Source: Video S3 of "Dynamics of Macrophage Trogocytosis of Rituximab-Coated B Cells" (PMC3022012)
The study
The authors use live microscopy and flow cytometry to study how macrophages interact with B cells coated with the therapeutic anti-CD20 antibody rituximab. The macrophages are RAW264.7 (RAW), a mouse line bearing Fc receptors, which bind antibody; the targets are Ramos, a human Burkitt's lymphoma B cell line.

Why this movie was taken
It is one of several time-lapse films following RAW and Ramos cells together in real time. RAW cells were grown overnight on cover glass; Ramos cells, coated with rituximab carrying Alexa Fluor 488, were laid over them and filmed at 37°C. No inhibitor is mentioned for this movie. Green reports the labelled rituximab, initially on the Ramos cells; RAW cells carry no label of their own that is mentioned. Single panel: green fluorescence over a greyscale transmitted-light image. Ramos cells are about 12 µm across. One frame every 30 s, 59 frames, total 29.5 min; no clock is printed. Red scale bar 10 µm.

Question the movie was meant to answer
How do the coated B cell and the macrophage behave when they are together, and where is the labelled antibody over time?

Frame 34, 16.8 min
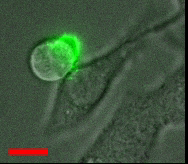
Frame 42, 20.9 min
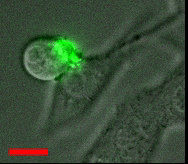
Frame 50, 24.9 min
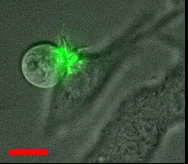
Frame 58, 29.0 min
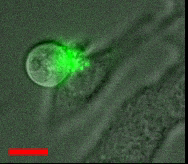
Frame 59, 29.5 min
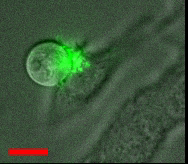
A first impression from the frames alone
Spikes carrying faint rituximab signal rise from the junction, then fold down. Seen: thin spikes grow from the contact from about 23.4 min, are longest near 24.4-24.9 min, shorten by 25.9 min and become a low labelled fringe by 27 min. A separate wedge stands up beside the contact at 28.5 min. The spikes arise only at the junction and carry faint label. Inference: if they belong to the macrophage, their label would mean that stripped antibody is displayed on the macrophage's outer membrane before uptake. If they belong to the Ramos cell, they could be membrane tethers drawn from the cap. The 28.5 min wedge hints at repeated ruffling, but one recurrence does not establish a rhythm.

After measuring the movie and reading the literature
Macrophage ruffles beside one faint antibody-labelled thread
Spikes briefly stand up where one macrophage grips an antibody-coated B cell and look like ordinary macrophage ruffles; whether they carry antibody cannot be told from this film, but one much thinner thread beside them probably does, in one contact for one to three frames.

When this macrophage pulls on the rituximab cap of a B cell, its edge throws up short-lived projections. At the one contact filmed, a stout spike roughly 4-5 um tall is upright from 24.4 to 25.9 min, hooks over at 26.4 and is gone at 27.0; a wedge stands at 28.5 min. The first reader's timing needs a small change, since the spike is thickest at 25.9 min.

The main question, whether the spikes carry antibody, cannot be settled for the obvious ones. Transmitted light leaks into the green signal by an amount I cannot fix. Uncorrected, the stout spike shows no excess at its fullest; corrected in three plausible ways, it shows 6 to 16 units. I withdraw my earlier reading that it is unlabelled. The wedge shows none, and neither do three spikes at one contact in Video S4.

A much thinner thread to the B-cell side is better supported. At 24.9 min its traced strip has an excess of 8.9 to 12.7 units under all four measures; the same strip in later frames gives about 1.0 +/-2.1. Scanned round the cap over 30 frames, the thread ranks first without correction, and under two of three corrections, narrowly in one. The strongest correction loses it among transmitted-light edges. So frame 50 is good evidence and frames 49 and 51 are weaker.

Spikes do not arise only at the junction. RAW cells ruffle away from contact earlier in this film, and the free B cell carries filaments. Ruffles beside captured B cells recur in S4 and S5, two of four films opened.

I infer that the stout spikes are ordinary macrophage ruffles (85%). The thread may be a projection or tether from the B cell's cap (50%), but filaments on the free B cell showed no separable green, which counts against it. Antibody displayed on macrophage membrane remains possible (25%). Membrane labels and a surface quench are needed; none exists here.

The paper largely has this. Figure 2C, from this movie, labels 'extensive RAW membrane ruffling' and its last panel shows the spike. Figure 6 shows rituximab exposed on macrophages before uptake. Transient macrophage protrusions at opsonized targets are known elsewhere (PMC12716991, PMC7948798). What is left as new is one faint thread at one contact, which cannot carry a claim. Low interest.

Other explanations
A. Stripped antibody displayed on macrophage ruffles. For: after correction the stout spike may carry label (up to 15.6 at frame 52); Fig 6C shows rituximab patches exposed on the surface of a detached RAW cell at 5 min, and Fig 6A has up to 18% such cells at 10 min. Against: no label on the wedge or on 3 of 3 S4 spikes. About 25% for the thread; undetermined, perhaps 30%, for the stout spike.
B. Out-of-focus glow only. Fits the 27 min fringe and cannot be excluded for the stout spike; unlikely for the thread at frame 50. About 15% for the thread.
C. Transmitted-light leakage or compression. Real in this file (local slope -0.5 to +0.06); it ruins the test on the bright spikes. The thread's own transmitted contrast is flat (60.8 v 61.6), so about 10%.
D. Rhythmic ruffling: one recurrence, not testable.
E. Drift or focus: frame-to-frame shifts at most about 2.7 px, spikes change shape against still neighbours; rejected.

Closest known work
Nearest: PMC3022012 (source, opened) - same movie; names the ruffling, shows the spike, and reports rituximab exposed on RAW cells before uptake. Left as new: only the faint labelled thread.
PMC12716991 (passages opened): a macrophage extends filopodia to a low-tension opsonized vesicle, quickly retracts them and takes small bites. Same: transient protrusions at a trogocytic contact. Differs: vesicle target; no antibody on protrusions mentioned in passages read.
PMC7948798 (passages opened): macrophage ruffles extend, roll over particles and retract; FcgR cups arise from filopodia. Differs: red cells, phagocytosis.
PMC11031382 (passages opened): antibody-enhanced CD32-driven nanoprotrusions, F-actin negative. Differs: transfer from the Fc-receptor-bearing cell to a T cell.
PMC9326535 (opened): review; my protrusion keywords had no match.
Abstracts only: PMC13653619, PMC8191298, PMC11838726.

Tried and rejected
Row-band profiles with a Gaussian baseline: unstable z values (frame 50 z only 3.0). Junction contrast time course: dominated by the Ramos edge. My earlier statement that the stout spike lacks label: withdrawn after correction for leakage. Hand-traced strips carry a placement error that I did not measure. Pre-contact Ramos filaments as a positive control: no separable green by eye, so the control failed. Literature searches are title-and-abstract only and found no antibody-labelled thread at a macrophage trogocytic contact.

